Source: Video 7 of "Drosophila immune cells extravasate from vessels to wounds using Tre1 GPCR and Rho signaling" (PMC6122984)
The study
The authors use late Drosophila pupae, whose wing hearts pump hemolymph and hemocytes (fly immune cells) through the wing veins. They wound the wing epithelium with a laser near a vein, film living pupae and test which genes in hemocytes matter for their response.

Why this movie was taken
It belongs to the basic description of wounds without gene knockdown, shown as a 3D IMARIS surface reconstruction of confocal time-lapse data. The pupa is about 75 h after puparium formation; wounds were about 40 µm wide and about 40 µm from vein L3. Green is ubiquitous GFP-Moesin (labelled epithelium); red is mCherry-Moesin driven by srp-Gal4 (labelled hemocytes). There is one panel; the wound is labelled but the vein is not. The printed clock runs from 2 to 202 min, presumably after wounding, about 2 min per frame. A scale bar is drawn but its length is not given. The file has no descriptive caption, so its match to this experiment comes from the text and labels.

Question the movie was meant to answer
How do hemocytes in and around the vein behave over time after a nearby epithelial wound?

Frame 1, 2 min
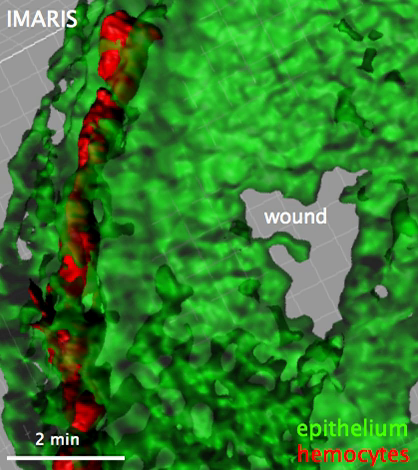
The late pupal wing is two thin epithelial sheets pressed together, with veins left between them as channels through which wing hearts pump hemolymph and hemocytes. A vein thus works rather like a simple blood vessel: its epithelial wall and associated matrix separate the circulating cells from the intervein tissue. The hemocytes, mostly macrophage-like plasmatocytes, are marked by srp-driven mCherry-Moesin, and the epithelium by GFP-Moesin; both mainly report actin-rich cell cortex. The experiment asks whether damage outside the vein changes what these cells do, including whether they hold on against the flow, crawl, or cross the wall to reach the wound.

At 2 min, the laser has opened a ragged gap in the epithelium, and the response has yet to show. Hemocytes are confined to a single narrow file alongside the wound, presumably inside vein L3, and partly veiled by epithelial signal as expected for cells within a walled channel. None appears in the tissue between vein and wound or at the wound edge, so any signal from the damaged cells has not yet drawn hemocytes out. Neighbouring hemocytes merge in the surface rendering, so they cannot be counted reliably, and one frame cannot tell circulating cells from attached ones.

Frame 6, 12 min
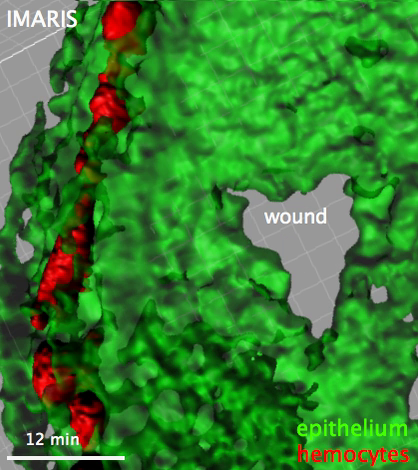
Over these ten minutes the hemocytes stay in the vein, and most now look held in place rather than carried by the flow. The same groups can be recognised at successive time points, changing shape and shifting only slightly along the channel, whereas cells drifting freely in pumped hemolymph should be replaced between images. Adhesion to the vein wall is the likely reason, though crowding or weak flow could also retain them. The wound need not be the cause: in another wing from this study with no visible wound, vein hemocytes also persist and change shape over minutes.

The hemocytes are also remodelling: the middle group stretches along the vein and draws apart from the group below, probably through actin-driven spreading and crawling. This movement runs mainly along the vein, not toward the wound, and no hemocyte has entered the tissue between them.

The epithelium has not begun measurable closure. The gap's edge changes, but its overall size is similar, so damage signals could still be spreading from an open wound.

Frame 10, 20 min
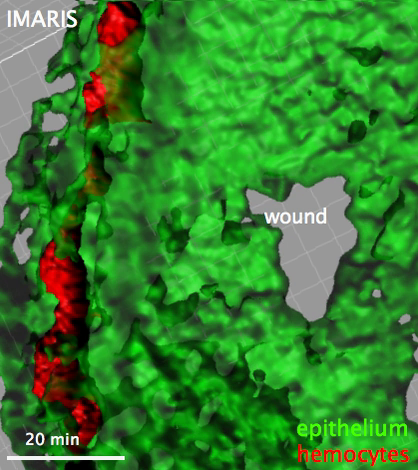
The hemocytes are still reorganising inside the vein rather than leaving it. The middle group extends along the channel over several minutes until it meets the group below, closing the space that had opened between them, so their earlier separation was temporary. Because the cells deform progressively and the same groups persist, adhesion with actin-driven crawling explains this better than free drift, although flow could be pushing attached cells along. The surface rendering cannot show whether they truly touch.

Further along the vein, a hemocyte group broadens into a flatter, veiled sheet whose margin lies along the wound-facing side. This may be spreading against the vein wall, perhaps a step before crossing it, but no cell body has clearly entered the tissue beyond.

The epithelium's narrow wound corners draw in, both the one facing the vein and the one at the lower tip, while the main opening remains. Early edge contraction or crawling could do this, but the edge has also shifted in and out since wounding, so it is too soon to call it closure.

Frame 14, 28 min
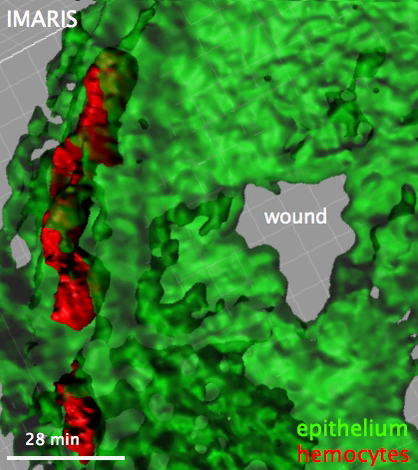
The hemocytes are now converging along the vein toward the stretch beside the wound. The upper group's trailing end moves into view and down the channel. Over the same minutes a lower group pulls free of the cells below and moves steadily the other way, leaving a gap behind it, from which the lowest group extends a thin tip. Bulk flow in one direction would not easily drive both, so adhesion and crawling are more likely. A wound signal could guide them, but hemocytes in another wing of this study with no visible wound also shuttle both ways along the vein, so this may be ordinary movement.

The lower group also pushes a pointed, partly veiled process toward the wound for a few minutes, then it gives way to a broader margin along the vein's wound-facing side. This may be probing of the wall, but no cell body has clearly crossed. The flattened upper sheet travelled along the vein, weakening its reading as a step before exit.

The wound has reopened at the corner facing the vein and is back near its starting size, so the epithelial edge is fluctuating rather than closing.

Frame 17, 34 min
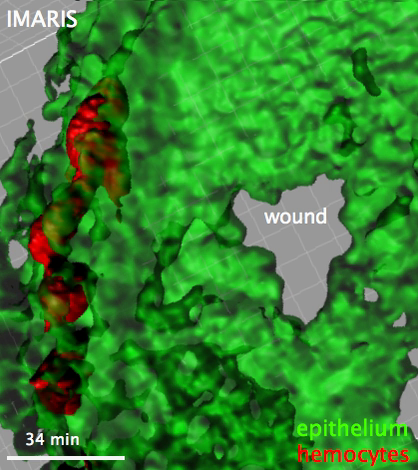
The hemocytes keep gathering along the vein toward the stretch beside the wound, which strengthens the convergence reading. The upper group moves down the channel as a unit: its rear retreats while a tapering process lengthens along its wound-facing side. The lowest group moves the opposite way. It reaches ahead with a thin extension, then its rear is drawn up and the body becomes compact. This extend-then-retract sequence fits actin-driven crawling with adhesion at the front and contraction behind, and opposite travel again argues against simple flow. The group between them shortens and rounds with little net travel, so not every cell is advancing.

The upper group's process points along the vein, and no hemocyte has clearly crossed. Much of the epithelial-marker "veil" travels and reshapes with the hemocytes, so some is probably their own ubiquitous GFP-Moesin; my earlier use of it as evidence of vein wall or wall-spreading was too strong.

The wound shows no clear net closure.

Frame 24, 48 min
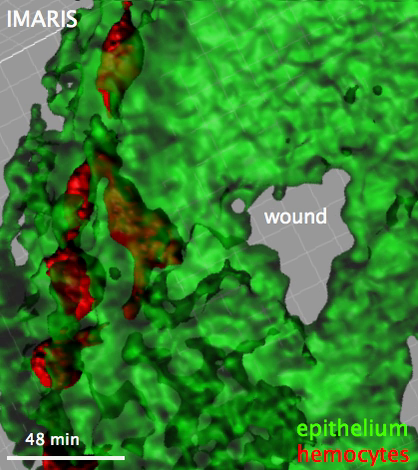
A hemocyte now appears to be leaving the vein, the first convincing exit in this movie. The upper group's process pushes out of the file as a blunt tip by 36 min and already forks at 38-40 min, one branch reaching toward the wound. That branch shortens by 42 min, then the front broadens and forks again by 46-48 min, with a broad lobe facing the wound and a thin arm running roughly parallel to the vein. A narrowing neck still tethers the rear to the file. Body material passing forward through a narrow neck suggests actin-driven squeezing through the vein wall, resembling vertebrate diapedesis. However, the wall is not separately marked, so the crossing point is inferred. My last note treated this process as movement along the vein; it was probably the start of exit.

The other hemocytes remain in the file, although a lower one extends a short process toward the wound side at 48 min. Another hemocyte group lies upstream by 44 min, first joined to the emigrating cell's rear by a thin neck and separate by 48 min, so it may have arrived from upstream or pulled apart from this group. The wound remains open, without clear net closure.

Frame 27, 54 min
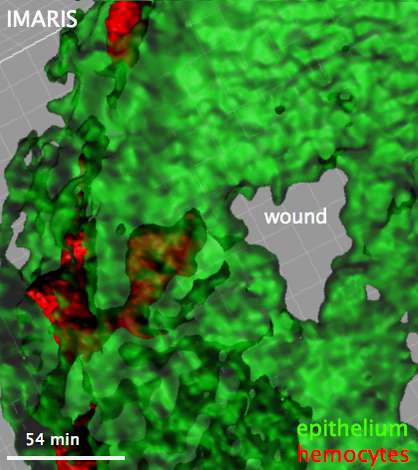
The first emigrating hemocyte has now freed its rear from the vein. Its upper neck is gone by 50 min and its body gathers into a compact mass between vein and wound, as expected if the trailing adhesions released and the cortex contracted. It then polarises again: by 54 min a blunt lobe reaches toward the wound's near corner, probably driven by actin polymerisation at the front.

Its lower arm meanwhile branches and spreads, meeting a process from the lower vein group by 50 min. This link thickens into a bridge as hemocytes in the file shift down and bunch beside it, thinning the file above. A second hemocyte may be starting out here, or the escaped cell may simply be touching its neighbours; the merged surfaces cannot distinguish these.

The upstream group steadily withdraws away from the wound stretch, so recruitment along the vein is not uniform. The wound remains open.

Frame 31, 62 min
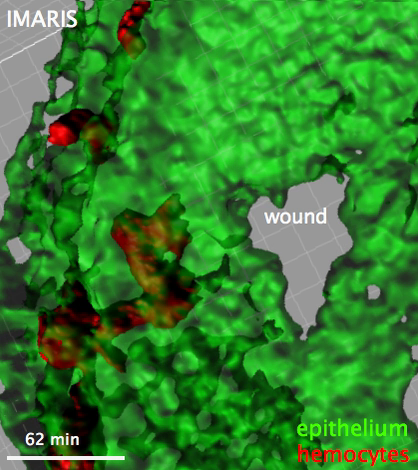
A second hemocyte now seems to be leaving the vein where the bridge formed, which strengthens that reading of the bridge. Its far end thickens toward the wound by 60-62 min, while the cells behind it in the file draw down into a tapering tail that shortens toward the exit site. This looks like bodies being pulled up behind a protruding front, perhaps through an opening already made. Merged surfaces still allow a single cell reattached to its neighbours.

The first emigrant probes rather than advances: its lobe nears the wound at 56 min, curls, and retracts by 60 min, so actin-driven protrusion there was not stabilised.

Upstream, a hemocyte appears abruptly at 58 min and stays, then spreads across the vein by 62 min. Delivery by flow followed by adhesion fits, though it could have come from the nearby file.

Epithelium bridges the wound's near corner at 56 min, and the isolated hole fills by 62 min. The same corner was pinched off at 48 min and reopened, so this may be a shifting edge rather than lasting closure; the main gap remains.

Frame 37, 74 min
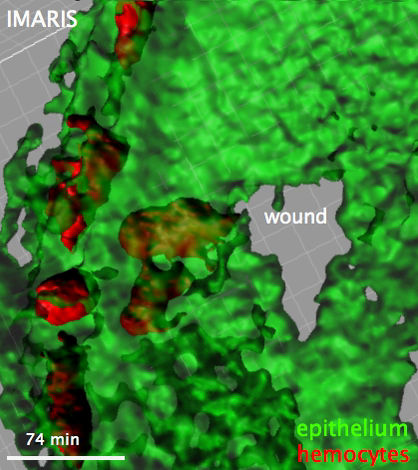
The first emigrant's forward lobe now reaches the wound. From 64 min it extends again, and by 74 min its tip lies at the wound's near corner while its body broadens behind. Unlike the earlier probing, this protrusion persists, probably because actin-driven extension is now stabilised by adhesion, with damage cues a plausible guide.

The bridge to the vein breaks by 64 min. The lower part of the escaped mass gathers outside, joined to the front part by a narrowing waist, which suggests two emigrated cells, although one bilobed cell remains possible. Most of the vein group stays behind, so my picture of its bodies being pulled through was overstated. That group sends thin branches into the tissue until 66 min, then withdraws them and rounds up by 72-74 min: an abortive exit.

Inside the vein, a slender process from this group thickens upstream, separates by 72 min and joins the newly arrived hemocyte, which has moved toward the wound stretch. The wound remains open and little changed.

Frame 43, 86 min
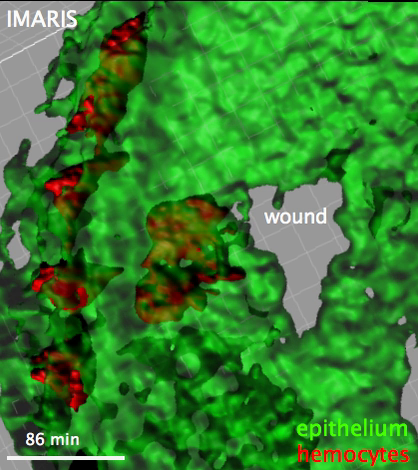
The escaped hemocytes hold the ground between vein and wound, consolidating more than advancing. The front one draws its rear toward the wound while its tip repeatedly meets and leaves the near corner, so my claim that this protrusion was stabilised was too strong. The rear one broadens toward its partner and by 86 min sends a thin arm wound-ward; the two surfaces merge, which could be contact or simply closeness.

Vein hemocytes keep testing the exit. At 78-80 min the rounded group rebuilds a bridge to the escaped pair, but it breaks by 82 min, leaving a pointed process and no clear transfer of a cell body. The opening may still be usable, though the wall is unmarked. The lowest group briefly reaches up to this group, pulls up its rear, then shortens.

Upstream, the pair in the vein splits by 80 min; one part joins the group above, while the other sends a short side process toward the tissue by 84 min. Adhesive contacts thus appear to be short-lived. The wound remains open.

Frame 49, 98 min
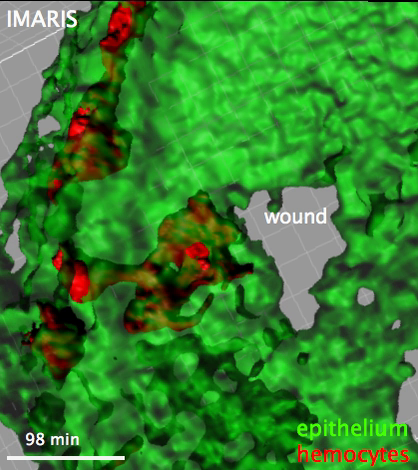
A third hemocyte now appears to be leaving the vein, at the site where earlier bridges broke. Its pointed process lengthens until it meets the escaped pair at 90 min, and this thin link thickens steadily to 98 min instead of snapping. Meanwhile the body inside the vein shrinks toward the exit, and a thin tail trailing upstream shortens. This fits a front anchored outside while actomyosin contraction draws the rear through, perhaps via a reused opening, although the merged surfaces also allow a cell merely stretched between the two compartments.

The lowest hemocyte group reaches up the vein and sends a fine process out toward the escaped cells at 92-94 min. It then withdraws that process and pulls up its rear, ending compact and nearer the exit. The rear emigrant extends a curved arm toward the wound.

Upstream, two hemocyte groups merge and bulge toward the wound side without exiting, while another arrives behind them by 92 min. The wound remains open, but it has lost about a sixth of its starting area. Its far and upper margins, where no hemocyte lies, have drawn in, so the epithelium itself is slowly closing.

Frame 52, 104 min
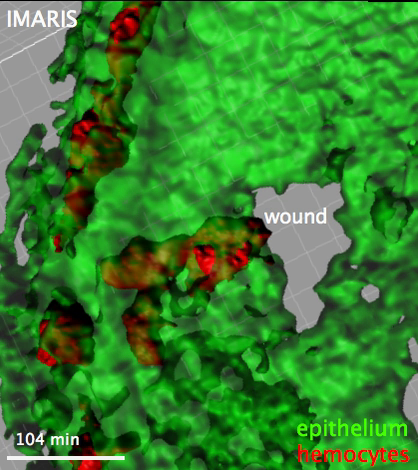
A third hemocyte has now completed its exit from the vein, confirming the reading of the thickening bridge. Its front stays joined to the escaped cells while the neck widens through 102 min. The bright rear still sits in the file then, but by 104 min it has left and formed a rounded end outside, with a clear gap behind it. Slow transfer of the body followed by quick rear release fits actomyosin contraction and loss of the last adhesions. Leaving where earlier bridges broke favours a reused opening, though the wall remains unmarked.

The front emigrant swings its upper lobe wound-ward, sends two fine processes to the edge at 100 min, then presents a broad front there by 102-104 min. The wound's near corner recedes, through local closure or hemocyte coverage. The rear emigrant withdraws its curved arm and elongates roughly parallel to the vein, so not every escaped cell is advancing.

Upstream, a hemocyte process extends down the vein toward the vacated exit. Another hemocyte appears at the lower end by 104 min.

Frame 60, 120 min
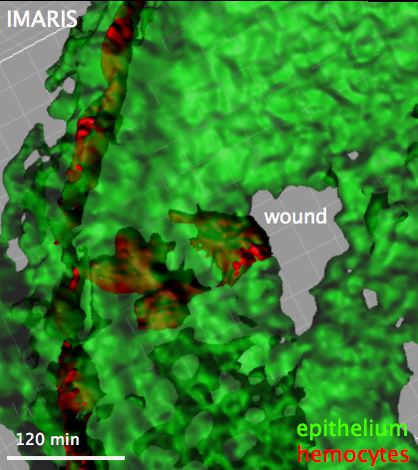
The escaped hemocytes now resolve into three bodies, supporting the count of three emigrants. A gap opens between the front cell and its partners by 110 min, and by 118 min their last link has broken. The front cell sends fine processes over the wound edge at 110-112 min, then spreads into a broad fan along it, leaving a trailing process behind. Adhesion at the damaged margin and actin-driven spreading fit this, perhaps as a step toward debris uptake, though none is visible. The lowest emigrant shortens and turns thin processes wound-ward, while the middle one reaches back toward the vein by 120 min, so guidance remains uneven.

Inside the vein, a hemocyte occupies the stretch beside the exit at 110-112 min, but that stretch is nearly empty by 118 min as cells shift down the channel. The upper file also draws up, then extends down again. Flow or crawling could explain this; proximity to the exit evidently does not ensure crossing. The wound holds at about four-fifths of its starting area, so its slow closure has paused.

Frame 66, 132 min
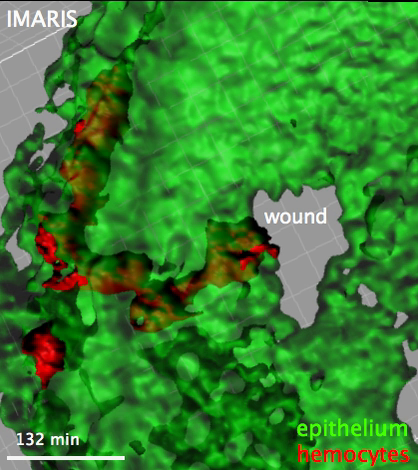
The vein is restocking the stretch beside the exit from both directions. Hemocytes gather there by 122-124 min and stay, so the emptying I noted was temporary. From above, the file widens as it shifts down, and by 132 min its trailing end has quickly cleared the upstream channel. From below, a hemocyte reaches up with a thin process at 122-124 min, then draws up its rear and rounds into a compact body by 128 min. Opposed movements again favour adhesion and crawling over simple flow.

The vein cells also rejoin the middle emigrant, and from 126 min this connection persists; at 132 min a blunt projection points into the exit. Another crossing is one reading, but the hemocyte area outside the vein falls by about a fifth between 130 and 132 min as the middle emigrant slims, so this cell may instead be drawing back toward the vein.

Outside, the front hemocyte holds the wound edge, repeatedly sending short processes over it. Its links with the middle emigrant break and re-form, including an upper arm that reaches it around 128-130 min and then withdraws, so the emigrants' separation was not lasting. The wound is a little smaller, at roughly three-quarters of its starting area.

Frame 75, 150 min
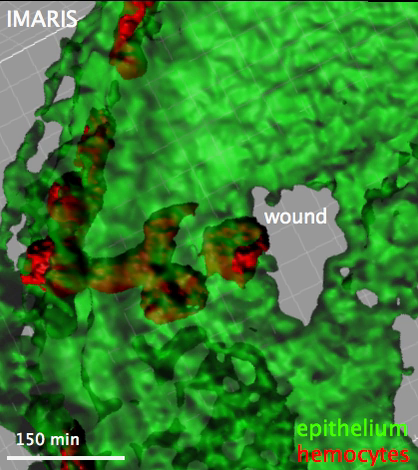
The third emigrant appears to draw back into the vein and then come out again. By 138 min the middle body outside has thinned to a strand, and the hemocyte area outside the vein is about a third smaller than at 130 min, while the file inside has filled down to the exit. By 140-142 min a thick body bridges the exit again as the file draws away upstream, and by 146-150 min the area outside has returned to its earlier level, not above it. The same cell squeezing back and forth through an opening explains this more simply than a fourth emigrant, though merged, overlapping surfaces leave exchange of cells possible.

Hemocytes keep resupplying this stretch. One appears upstream by 134 min, and a larger group gathers below by 142 min. This lower group reaches up to the exit at 144 min, then divides, leaving most of the channel below empty by 150 min, when other bodies sit packed at the exit.

Outside, an emigrant raises an arm that touches the front hemocyte's process by 144 min, then separates. The front cell rounds up but keeps its place at the wound edge, suggesting continuing adhesion. The wound stays open, at just over three-quarters of its starting area.

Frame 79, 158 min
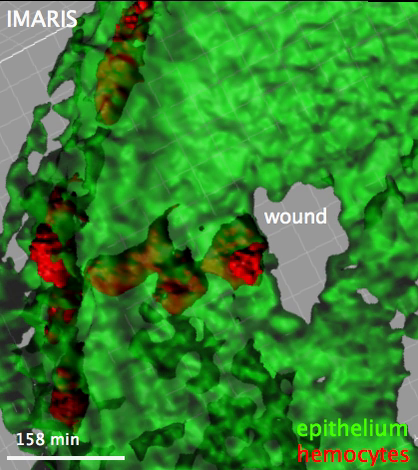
The hemocytes outside the vein have now lost their link to those inside, so the cell that came back out appears to have freed its rear again. The bridge lasts until 154 min, parts by 156 min and leaves a full, rounded rear just outside the presumed wall by 158 min. Release of the last adhesions and rear contraction would produce this. The three escaped bodies cover no more area than the three did at 120-130 min, so no fourth emigrant is needed. The bodies packed at the exit stay in the vein: crowding there is not enough to send them across.

Inside the vein, the upper file stretches into a thin strand by 156 min. It breaks by 158 min, leaving a stouter group upstream, as expected if a tensed, attached cell recoiled. From below, another hemocyte group moves up, reaches toward the exit with a fine process at 156 min, then compacts as that link thins.

At the wound edge, the front hemocyte keeps its place but extends its rear back to the other emigrants. The wound remains open, with no further closure in these minutes.

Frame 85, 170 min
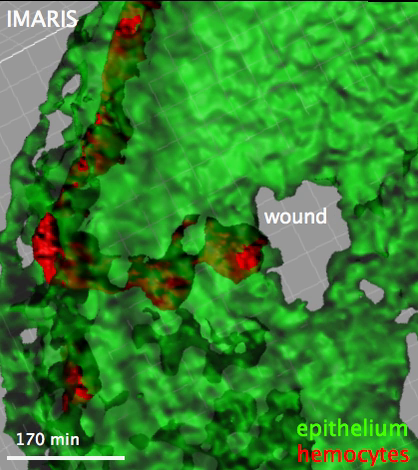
A hemocyte that had left the vein appears to have gone back in for a second time. The rounded body outside the exit rejoins a vein hemocyte at 160 min. By 162 min it has parted from the other emigrants, and it draws back toward the channel, leaving only a short process outside at 164 min. The hemocyte area outside falls by about a quarter over 158-164 min, as expected if a body left the tissue. Crossing therefore looks reversible, probably through an opening that still admits cells, although part of the body may instead have merged into the compact middle mass.

The vein hemocyte then pushes out again: a branched process emerges by 166 min, broadens, and joins the middle emigrant's backward extension by 170 min. This is a renewed exit attempt or a contact, not yet a crossing.

Upstream, the hemocyte group withdraws until 164 min, then returns as a thin strand that thickens into a file reaching the exit, restocking it. The front cell holds the wound edge, and the wound stays at about three-quarters of its starting area.

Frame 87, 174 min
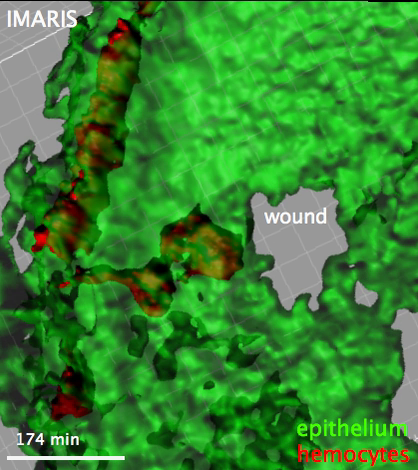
The hemocytes are pulling back on both sides of the vein wall. The renewed exit attempt has been aborted: the vein hemocyte's broad process thins to a strand by 172 min. By 174 min its body has withdrawn up the channel into a rounded mass, which suggests its front adhesions failed while the rear held. The middle emigrant still tapers back to the exit as a narrow tail, so much of the bridge was probably its own extension. Merged surfaces leave that uncertain.

The front hemocyte still touches the wound at 172 min, but by 174 min it has rounded up and drawn back toward the middle emigrant, leaving a clear gap. Its hold on the edge, kept for about an hour, was therefore not permanent. It may have released its grip and contracted, with no sign of why.

Upstream, the file thickens and its trailing end comes into view, so vein cells are still gathering above the exit. The wound remains open, unchanged in these minutes at about three-quarters of its starting area.

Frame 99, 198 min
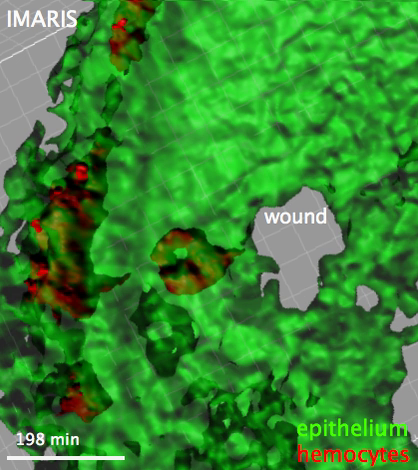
Another escaped hemocyte probably returns to the vein. At 176-178 min the middle emigrant is stretched between the exit and the front mass; at 180 min the link to the front mass parts, leaving a blunt process attached to the vein, which shortens back by 182-184 min. The front mass gains little area as the middle body vanishes, so most of that body seems to have gone inward, although some may have joined the front cell or lie beneath it. By 182 min only one compact mass remains outside. It sends a backward process that meets or nearly meets a vein hemocyte's thin protrusion at 190 min, then retracts it by 198 min. A pointed process repeatedly extends toward the wound, renewing its polarity there after the retreat at 174 min.

Inside the vein, the file shifts down and packs beside the exit, breaking from cells upstream by 196-198 min. Only a thin process emerges, so crowding again does not ensure crossing.

A GFP-Moesin-only patch below the emigrants, already present as ragged texture, condenses into a distinct body by 182 min and persists; it is probably epithelial material, though a cell without detectable srp-driven marker is possible. The wound remains open but has shrunk further, to about seven-tenths of its starting area.

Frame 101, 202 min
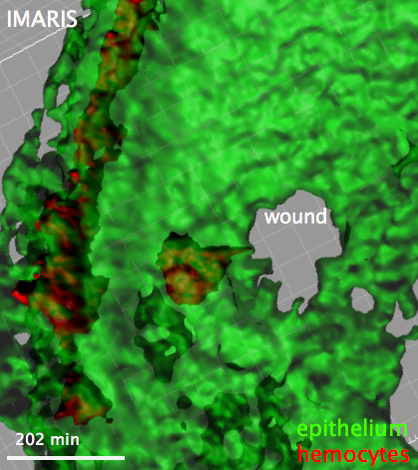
The vein is still being resupplied at the end of the movie, while the escaped hemocyte mass stays oriented toward the wound. Upstream, hemocytes extend a thin strand down the channel by 200 min. It thickens and joins the packed file by 202 min, so the break I noted was temporary. The file also reaches downward, forming a narrow link with the lowest group. Stretching from both sides fits attached, crawling cells, though flow could help push the upper ones. At the exit, the thin process retracts to a blunt bulge by 200 min: another attempt without crossing.

Outside, the emigrant mass rounds up behind a slender process that lengthens until its tip reaches the wound edge, suggesting that actin-driven polarity persists without the body advancing. The GFP-Moesin-only body persists, still unidentified.

Over 200 minutes, a few hemocytes crossed singly and haltingly toward the wound, and some apparently returned. The vein beside it began full, thinned and refilled, so it shows turnover rather than a clear net build-up. The wound has lost nearly a third of its area but remains open.

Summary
The late pupal wing vein works like a simple vessel, carrying hemolymph and hemocytes between epithelial sheets. At 2 min hemocytes lay in a single file, presumably inside L3, and none was near the wound. From about 12 min many stayed, deformed and shifted along the channel, suggesting adhesion and crawling; by 28-34 min groups moved in from opposite directions. One hemocyte pushed out from 36 min, kept a narrow neck at 48 min and freed its rear by 50 min. A second probably left by 64-74 min, and a third at 90-104 min through a thickening bridge. Body passing through a neck before sudden rear release fits actin-driven protrusion with actomyosin contraction. Emigrants touched or spread along the wound edge until the front one drew back at 174 min. Crossing also ran backward: around 132-138, 160-164 and 180-184 min, bodies outside apparently drew back into the vein, and after the first return one came out again. At 202 min one compact mass pointed toward the wound and vein hemocytes were packed beside the exit. The wound had closed slowly and unevenly, losing nearly a third of its area, but was still open.

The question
The movie answers this partly. Hemocytes remain in the vein near the wound, rearrange along it, and a few appear to cross its wall toward the wound, slowly, one at a time and often reversibly. The frames at 2, 48 and 98 min show confinement, the first exit and the third crossing; 104 min shows its release. At 150 min an emigrant sits at the wound edge, and at 202 min many hemocytes still remain inside. The vein beside the wound was full at the start, nearly empty near 118 min and full again at the end, so net accumulation is not shown. The vein wall is unmarked and touching cells merge, so crossing points and counts are inferred. In another wing of this study with no visible wound, vein hemocytes also persist, deform and move both ways for 49 min, with no exit seen. So movement along the vein need not be a wound response, while exit is the better candidate; one wing of each cannot prove it. The movie does not test genes.

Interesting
1. Later crossings and attempts cluster at one stretch of vein, below where the first hemocyte left. An early crossing may leave an opening or softened matrix. Moderately sure of the clustering, unsure of the cause. Label basement membrane and junctions, then ablate the second emigrant and see whether others still use the site.

2. Crossing seems reversible: hemocyte area outside the vein falls by about a third over 130-138 min and recovers by 146-150 min, then falls again at 158-164 min and after 178 min, while several protrusions abort despite crowding inside. Commitment may depend on front adhesion or a fading cue. Fairly sure of aborted attempts, moderately sure of re-entry, because bodies can also overlap in depth. Photoconvert single hemocytes and track them.

3. Three emigrants seem distinguishable around 120 min, but only one compact mass remains by 184 min. The front mass barely grows as the middle body vanishes beside the vein, so return to the vein is the favoured explanation; clustering, death or fading srp-driven signal are others. The GFP-Moesin-only body nearby is probably epithelial, since similar texture lay there earlier. Low to moderate confidence. Measure volumes in raw stacks, and use nuclear hemocyte labels, permanent lineage marking and a death reporter.

